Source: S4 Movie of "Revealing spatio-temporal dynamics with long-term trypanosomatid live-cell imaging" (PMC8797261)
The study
The authors confine live, motile Trypanosoma brucei (procyclic, insect form) in small agarose microwells filled with liquid medium, so that cells can be filmed for up to a day, and use this to study cell division.

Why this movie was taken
To follow one cell and its descendants while telling older flagella from newer ones. One allele of PFR2, a protein of the paraflagellar rod (a structure alongside the flagellum), carries the green fluorescent protein mClover3 (mClv3). RNAi against mClv3, induced 12 h before plating, targets only the tagged PFR2, with the aim that flagella built later lack the label; untagged PFR2 remains. Left panel: DIC. Right panel: PFR2-mClv3 fluorescence (shown in grey), the same field captured simultaneously. The yellow diamond tracks the initial mClv3-positive cell in both panels. The well is 100×100×5 µm; 40× oil lens; one frame every 10 min for 24 h. Scale bar 20 µm. No clock is printed.

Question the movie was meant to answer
When do the cells in the well divide, which cells carry the fluorescent label over time, and how does division timing compare between daughter cells?

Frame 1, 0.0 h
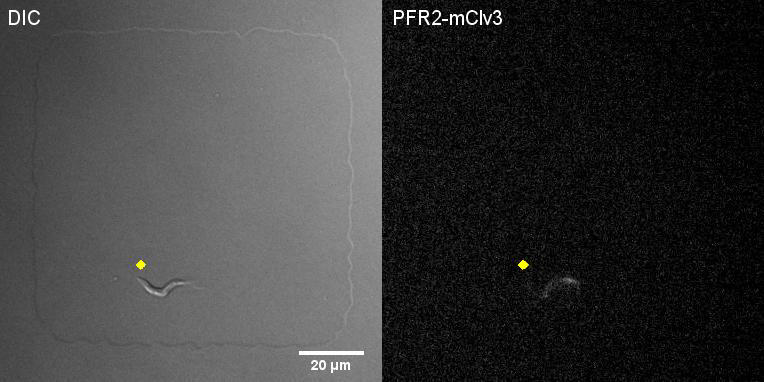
A single procyclic *Trypanosoma brucei* is confined in a shallow, medium-filled well, so every cell that appears later should be its descendant. The trypanosome swims with one flagellum, which emerges from a pocket toward the posterior, runs attached along the body and beats mainly from its anterior tip. The paraflagellar rod, a lattice containing PFR2, lies beside the axoneme and is needed for normal motility. In other work, procyclic cells keep the old flagellum while building a new one posterior to it. Cleavage then runs from anterior to posterior, so one daughter inherits each flagellum. Because assembled rod protein turns over little, RNAi against the mClv3 tag should leave old rods labelled and make later ones dark, turning the label into a marker of flagellar age and letting the daughters' division times be compared.

The founder now looks like an intact, single cell about 20 µm long, its body bent in a wave. It carries one faint PFR2-mClv3 band along its middle and tapered anterior, with none detectable at the posterior end, as expected for a rod that starts beyond the pocket. This rod probably contains tagged protein made before or early in the 12 h induction. An unlabelled second flagellum cannot be excluded, so its cell-cycle stage is uncertain.

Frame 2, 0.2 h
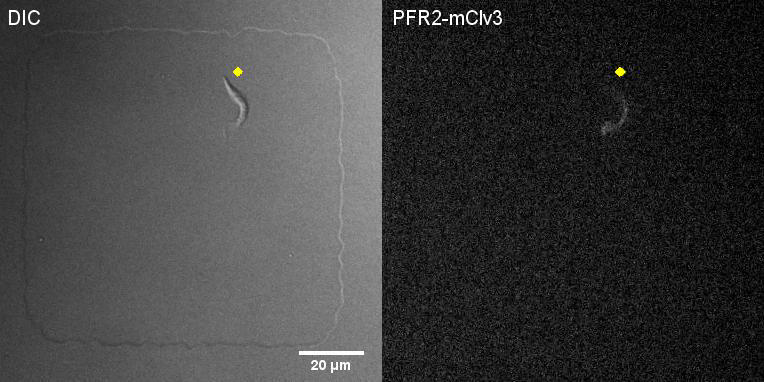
The trypanosome is swimming freely inside the well: in ten minutes it ended up about 60 µm, roughly three body lengths, from where it started. A displacement that large needs active propulsion, so the flagellum is still beating with enough force after plating. Procyclic cells usually swim at several micrometres per second, so the real path was probably much longer, with turns and wall encounters falling between frames. This net distance is therefore not a swimming speed.

The cell remains a single body with no cleavage furrow. Its PFR2-mClv3 band again follows the middle and the thin, now hooked, anterior end, while the posterior is dark, confirming the polarity described earlier. The signal is strongest near the anterior tip, probably because the curled flagellum overlaps itself there, though a tip richer in tagged protein is possible. No second labelled rod is resolved, so the cell-cycle stage is still open.

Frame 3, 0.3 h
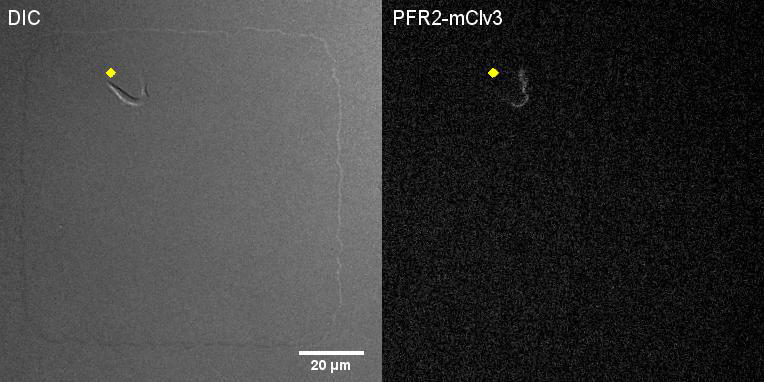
The trypanosome is still swimming and bending strongly, having ended about 35 µm from its last position, so its flagellum has kept driving it since plating. The body now folds into a J. The posterior half is fairly straight, while the anterior half turns back sharply, as expected if the flagellum attached along the flexible anterior cell body bends it as it beats.

PFR2-mClv3 again runs from the bend to the anterior tip and is absent from the posterior arm. It reaches a few micrometres past the clearly visible body, probably tracing the very thin anterior end and flagellum tip. The labelled anterior arm looks wavy and broadened, most likely because it was beating during the exposure. With that arm more open, the signal is less concentrated at the tip, which favours the earlier overlap explanation over tip enrichment. No furrow or distinct second labelled rod is visible, and an unlabelled new flagellum remains possible.

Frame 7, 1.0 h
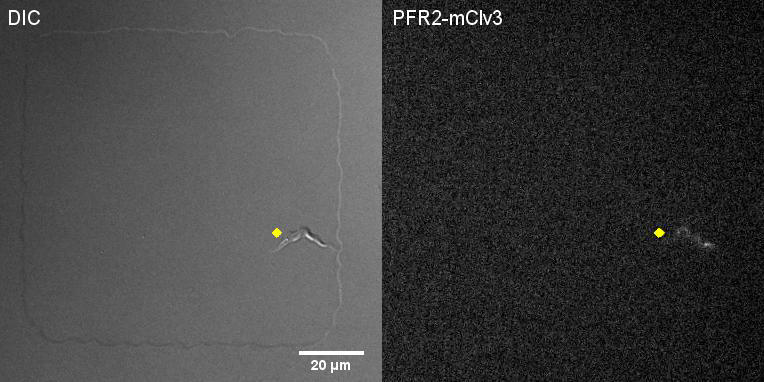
The trypanosome is still propelling itself around the well forty minutes on, with net shifts of roughly 15 to 60 µm between ten-minute frames and no lasting direction. This fits continued flagellar beating interrupted by turns and wall encounters. It now lies with one end close to the wall.

PFR2-mClv3 still marks one recognisable rod, running from the bend to the wall-facing end, so the old flagellum's incorporated label persists. No clear loss can be judged at this faint signal.

The unlabelled arm has become more informative: it tapers to a thin end and shows two roughly parallel ridges, and the whole outline is about 24 µm long, slightly longer than before. The cell may be carrying a new, dark flagellum there, or may even be cleaving, with a label-free daughter trailing from the labelled one. Movement or twisting during exposure could give the same appearance in a single frame. No furrow or separation is resolved, so I would not call division yet.

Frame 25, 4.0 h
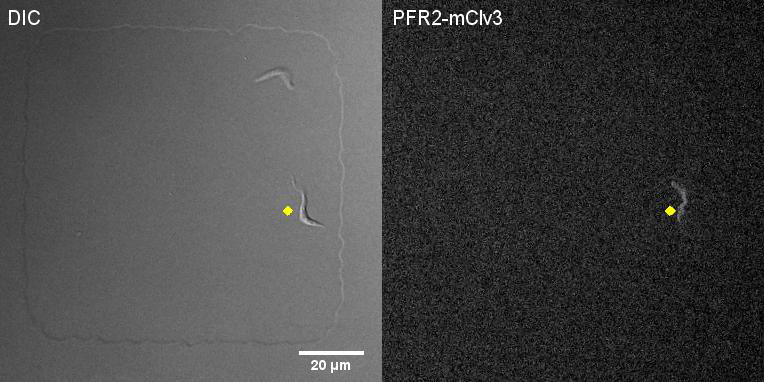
The founder has divided, and its two daughters now swim independently. At 1.7 and 1.8 h two ridges ran side by side in its rod-free rear half, probably the cleaving daughters. Two bodies lay against each other at 2.0 h and were nearly 50 µm apart at 2.2 h, so abscission was complete by then. This starts the clock for comparing their next divisions. They were touching end to end again at 2.3 h and far apart at 2.5 h, so cells that have already separated can meet again.

One daughter keeps the PFR2-mClv3 rod, running into its thin anterior end, while its sister has no detectable rod. The labelled cell therefore probably inherited the old flagellum and the dark cell the new one, assembled mostly after RNAi had depleted tagged PFR2. The dark daughter still crosses the well, consistent with untagged PFR2 supporting a working rod.

In other work, a new flagellum takes hours to build, so the founder was almost certainly late in its cycle at plating. The tapering dark arm at 1.0 h was probably the future unlabelled daughter, not simply the founder's posterior. Neither daughter shows a furrow yet.

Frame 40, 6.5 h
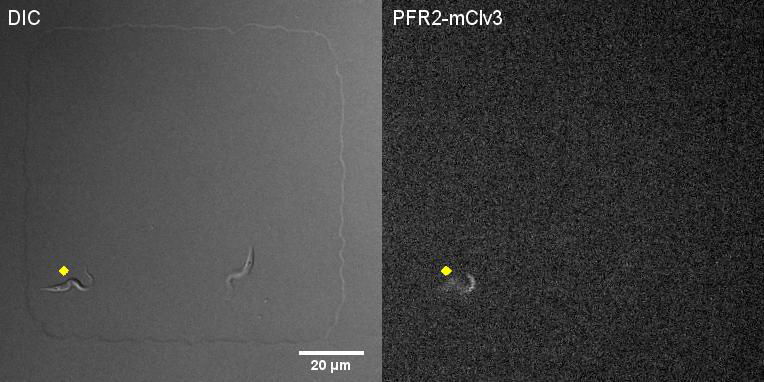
Both daughters are between divisions. More than four hours after separating they are still two single trypanosomes with no cleavage furrow, and both keep crossing the well. They came close enough to touch near 5.3 h but were far apart again ten minutes later, so that was an encounter, not a division. Procyclic cells in culture divide about every 8.5 h (PMC5730572), so both are probably duplicating their basal body, flagellum and DNA. A new flagellum would be hard to see if its rod is unlabelled.

PFR2-mClv3 stays with the same daughter, mostly along its middle and curled anterior, while its sister remains dark. This supports a stable old rod and continuing RNAi, with no sign of label passing between cells. The dark daughter is smaller, with an outline roughly three quarters the area of her sister's. That fits other work in which the new-flagellum daughter starts with a shorter body and flagellum and lengthens them in G1 (PMC6771564), although bending and focus blur the comparison.

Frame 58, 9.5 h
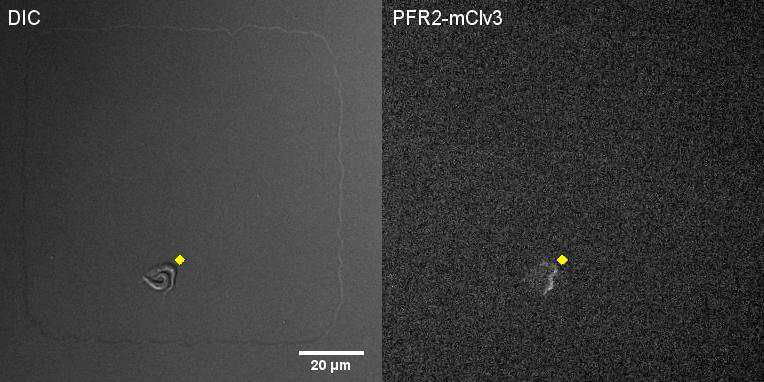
Both daughters are still undivided through 9.2 h, about 7 h after they separated, so neither next division time is set yet. That is still within a procyclic cycle of roughly 8.5 h. Each remains a single slender body with no resolved furrow, and both are getting larger than they were earlier, as cells building a second set of organelles should. They keep crossing the well independently, touching briefly near 7.2 and 8.3 h and passing close together near the wall at 8.0 h.

They met again by 9.3 h, and at 9.5 h, in a different part of the well, several curved ridges nest tightly together, with no separate cell elsewhere. The labelled daughter had been about 60 µm away half an hour earlier, so this is probably an encounter between two swimmers, like the one near 5.3 h. A cleavage hidden in the tangle cannot be excluded until they separate.

PFR2-mClv3 still marks essentially one rod, now along one side of the pair. A barely detectable signal also covers the "dark" sister, as at 7.5 h. Averaged over this interval it is no brighter than the rod-free posterior of the labelled cell, so it is more likely general cell fluorescence than a second labelled rod.

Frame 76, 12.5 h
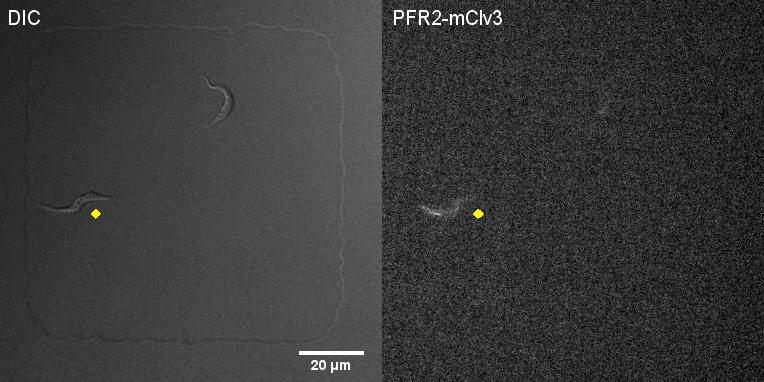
The two sisters are still undivided more than 10 h after separating, but both have grown, and they repeatedly meet and part. Each outline now covers about 1.5 times the area it did around 5 h, as expected of cells that are enlarging and probably building a second flagellum. No furrow is resolved, and only two cells are present throughout.

The sisters were far apart at 9.7 h, so the tangle at 9.5 h was an encounter. They then met again and again: posterior to posterior at 10.0, 10.7, 11.0, 11.3 and 12.2 h, flagellum tips pointing apart, but in other arrangements at 10.2, 10.3 and 10.8 h, and well apart at 11.2, 11.5 and 12.5 h. Changing partners' ends and clear separations within ten minutes argue against one unbroken cytokinetic bridge. In other work, procyclic daughters just before abscission are joined by the old-flagellum daughter's posterior to the side of the new-flagellum daughter, not posterior to posterior (PMC4159584). Weak posterior stickiness or repeated collisions in a shallow well fit better.

PFR2-mClv3 still fills one cell's anterior rod. The partner's faint signal at 12.0 and 12.5 h is no stronger than that of the labelled cell's own rod-free posterior, so it need not be tagged PFR2.

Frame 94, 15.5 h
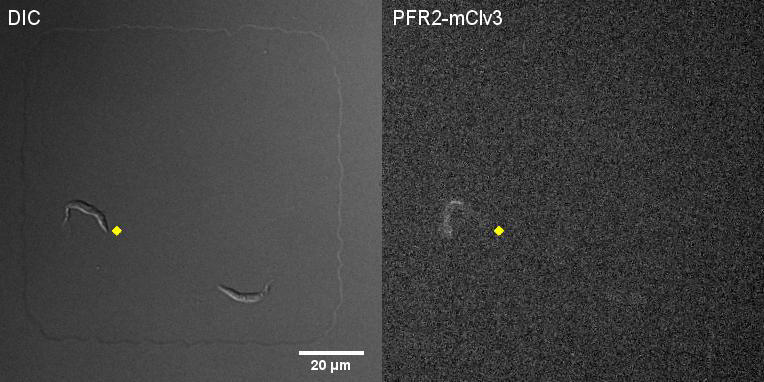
The labelled trypanosome and its sister are still the original pair, and neither has visibly divided, about 13 h after they separated. Only two slender bodies are present throughout, neither with a resolved furrow. Both stay enlarged, which suggests cells late in their cycle and not arrested small ones. The delay is well beyond the roughly 8.5 h typical of procyclic cells in culture (PMC5730572). Continued swimming and growth argue against general collapse. Confinement alone is a weak explanation, because unlabelled cells in wells of the same size in a companion movie divided again after about 9 h; illumination, RNAi, the cell line or natural variation remain possible.

The sisters also kept meeting. They lay posterior to posterior at 13.0 h, were far apart at 13.2 and 13.3 h, joined the same way at 13.5 h and were apart again by 13.7 h. At 14.3 h they lay side by side, and at 14.5 h the labelled cell's anterior tip reached its sister. Cells that are fully separate can therefore adopt the posterior arrangement, so it is reversible contact.

PFR2-mClv3 remains in the same anterior rod. The sister's faint signal and the hint of signal in the labelled cell's posterior at 14.5 and 15.0 h are similarly weak on average across this interval, several-fold below the rod, so neither indicates a new labelled rod.

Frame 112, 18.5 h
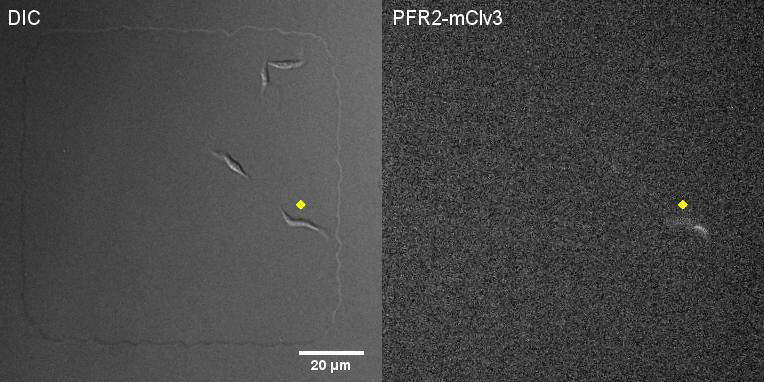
The trypanosomes have gone through their second round of division, and the labelled, old-flagellum daughter divided first. At 16.3 h she carries a side arm beside her posterior half, most simply the splayed anterior of a new daughter being cut away, while her unlabelled sister swims elsewhere as one long cell. By 16.5 h the labelled cell is abruptly smaller, her outline down from about 74 to 50 µm², and a third, short, dark cell has appeared, lying against the long sister near the wall. From 16.7 to 18.0 h three cells swim: the labelled one, the short dark one and the still long sister.

The unlabelled sister follows. At 18.2 h her body is kinked and shows two free flagellar ends, and by 18.3 h two short bodies hang together from one point, giving four cells. The two still touching at an angle at 18.5 h may be these daughters. The intervals since the first division are thus about 14.3 h for the old-flagellum daughter and 16 h or slightly more for the new-flagellum daughter, a difference near 2 h. Other work found equal average G1 length in the two daughter types (PMC6771564), so this single pair could reflect later phases or chance.

Only one cell keeps the strong PFR2-mClv3 rod, so the old flagellum passed whole to one daughter. All the dark cells show the same faint, diffuse signal, which favours autofluorescence over an inherited labelled rod.

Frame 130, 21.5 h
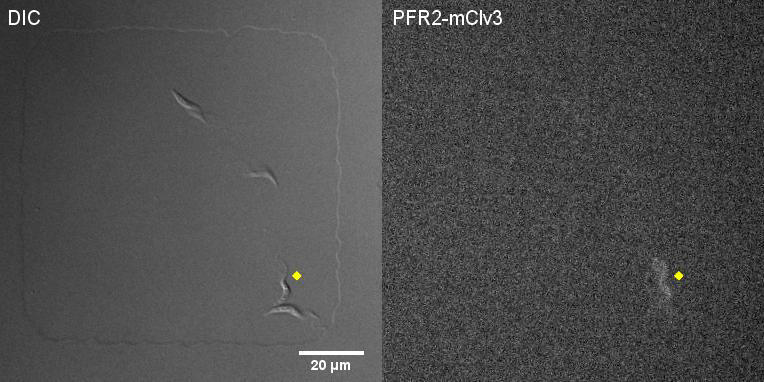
The second round of division has produced four independent trypanosomes, which are now swimming, meeting and parting without any further visible cleavage. The two cells touching at 18.5 and 18.7 h were apart by 18.8 h, and all four were well separated at 19.7 h. At three to five hours after cytokinesis, a third round would not be expected yet.

The cells also keep gathering at their posterior ends. At 19.0 h all four converge on one point beside the wall with their thinner ends splayed outward. Two have already swum off by 19.2 h. The labelled cell then meets one partner at 20.5 h and two at 20.7 and 21.0 h, and at 21.2 h the three unlabelled cells join at their posteriors while the labelled one swims elsewhere. Such changing groups, which mix cells from both second-round divisions, are hard to explain by incomplete cytokinesis and favour reversible posterior contact, perhaps promoted by confinement, though repeated collisions remain possible.

PFR2-mClv3 still marks one cell's anterior rod clearly, its waves following the flagellum at 21.0 h. The rod looks fainter and more diffuse at 21.5 h although its total signal is unchanged, probably because it moved during exposure. The founder's old flagellum has therefore most likely passed intact through both divisions.

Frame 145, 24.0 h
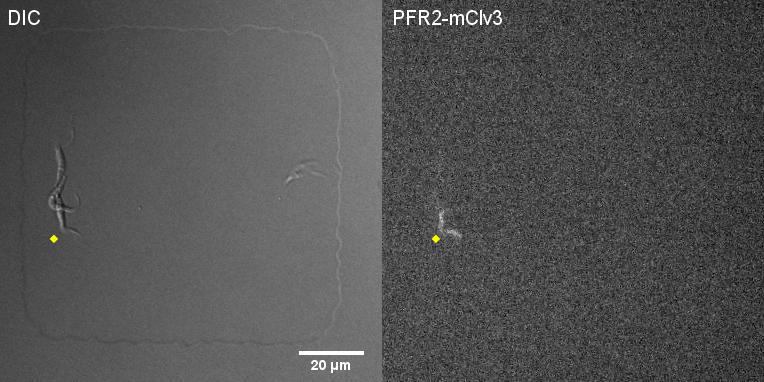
The four trypanosomes end the day still swimming and between divisions. Four separate bodies at 23.2 h, and the same count at 23.7 h, show that no third division had finished by then, about 7 h after the labelled cell's division and 5 h after her sister's. At 24.0 h three cells tangle beside one wall while the fourth swims near the opposite wall. Its forked end is probably a beating anterior, though an early furrow cannot be excluded.

Groups keep forming and dissolving: three cells were joined at 22.0 h, all four were apart at 22.2 h, three gathered again at 22.3 h, and these had scattered by 22.5 h. This again favours reversible contact over unfinished cytokinesis.

PFR2-mClv3 remains strong in one rod, so the founder's old flagellum has probably persisted for 24 h and two divisions. Its brightness varies from frame to frame with movement and focus, and its total signal is only about a tenth lower than after the first division, so neither clear loss nor new labelling can be claimed. The faint signal in the other three cells stays at the level of the labelled cell's own rod-free posterior. The later flagella therefore carry no detectable labelled rod, as RNAi against the tag should produce.

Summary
A procyclic trypanosome passes its old flagellum to one daughter and a newly built one to the other. RNAi against the mClv3 tag makes this inheritance visible because assembled rods keep their label while later rods contain mainly untagged PFR2. The founder swam with one detectable labelled rod, and its tapering, unlabelled arm at 1.0 h suggested that division was near. Two bodies lay against each other at 2.0 h and were nearly 50 µm apart at 2.2 h. One daughter kept the labelled rod, while her smaller, dark sister also swam actively, consistent with a working untagged rod. Both grew, and repeatedly met and parted, without dividing for about 14 h. The labelled daughter divided between 16.3 and 16.5 h, giving three cells. The dark sister followed at about 18.3 h, giving four. All kept swimming, no third division had finished by about 23.7 h, and one strong rod persisted to 24.0 h.

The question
The movie answers this fairly well. One cell becomes two by 2.2 h, three by 16.5 h and four by 18.3 h; all four are clearly apart at 19.7 h. Only one cell carries a strong PFR2-mClv3 rod throughout, most simply the successive inheritor of the founder's old flagellum. The old-flagellum daughter divided first, about 14.3 h after the first division, and the new-flagellum daughter about 16 h or slightly more after it, a difference near 2 h. The order rests on size as well as label: the labelled cell shrank by about a third at 16.5 h, while her sister stayed long until 18.2 h. Ten-minute sampling and contact between cells leave each time uncertain by about ten minutes, or up to half an hour for the dark sister's final separation.

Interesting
First, the cells repeatedly joined, often by their posteriors, then parted within ten minutes to half an hour (for example 10.0–11.3, 13.0–13.7 and 19.0–22.5 h), sometimes in groups of three or four. This could be reversible adhesion or confinement-driven collision. Unlabelled cells in the companion movies also gather and part, so the tag RNAi is not required. I am sure of the meetings, but not of adhesion. Faster imaging of differently labelled, unrelated cells in wells of several sizes would test it.

Second, the interval between divisions was about 14–16 h, longer than the 8.5 h reported in culture (PMC5730572), although swimming and growth continued. Unlabelled cells in a companion movie, in a well of the same size, took about 8.5 and 9.2 h, so confinement alone is an unlikely cause. Light, RNAi, the cell line or natural variation could contribute. I am confident the interval was long, but not why. Many wells with and without induction and fluorescence illumination would separate these causes.

Third, the old-flagellum daughter divided about 2 h before her sister. The new-flagellum daughter starts smaller and must lengthen her body and flagellum (PMC6771564), which might delay her, but the same work found equal average G1 length in both daughters. I am confident of the order here, but one pair cannot show a rule. Tracking many labelled pairs, with nuclear and kinetoplast markers to time each phase, would show whether the delay is general and where it arises.

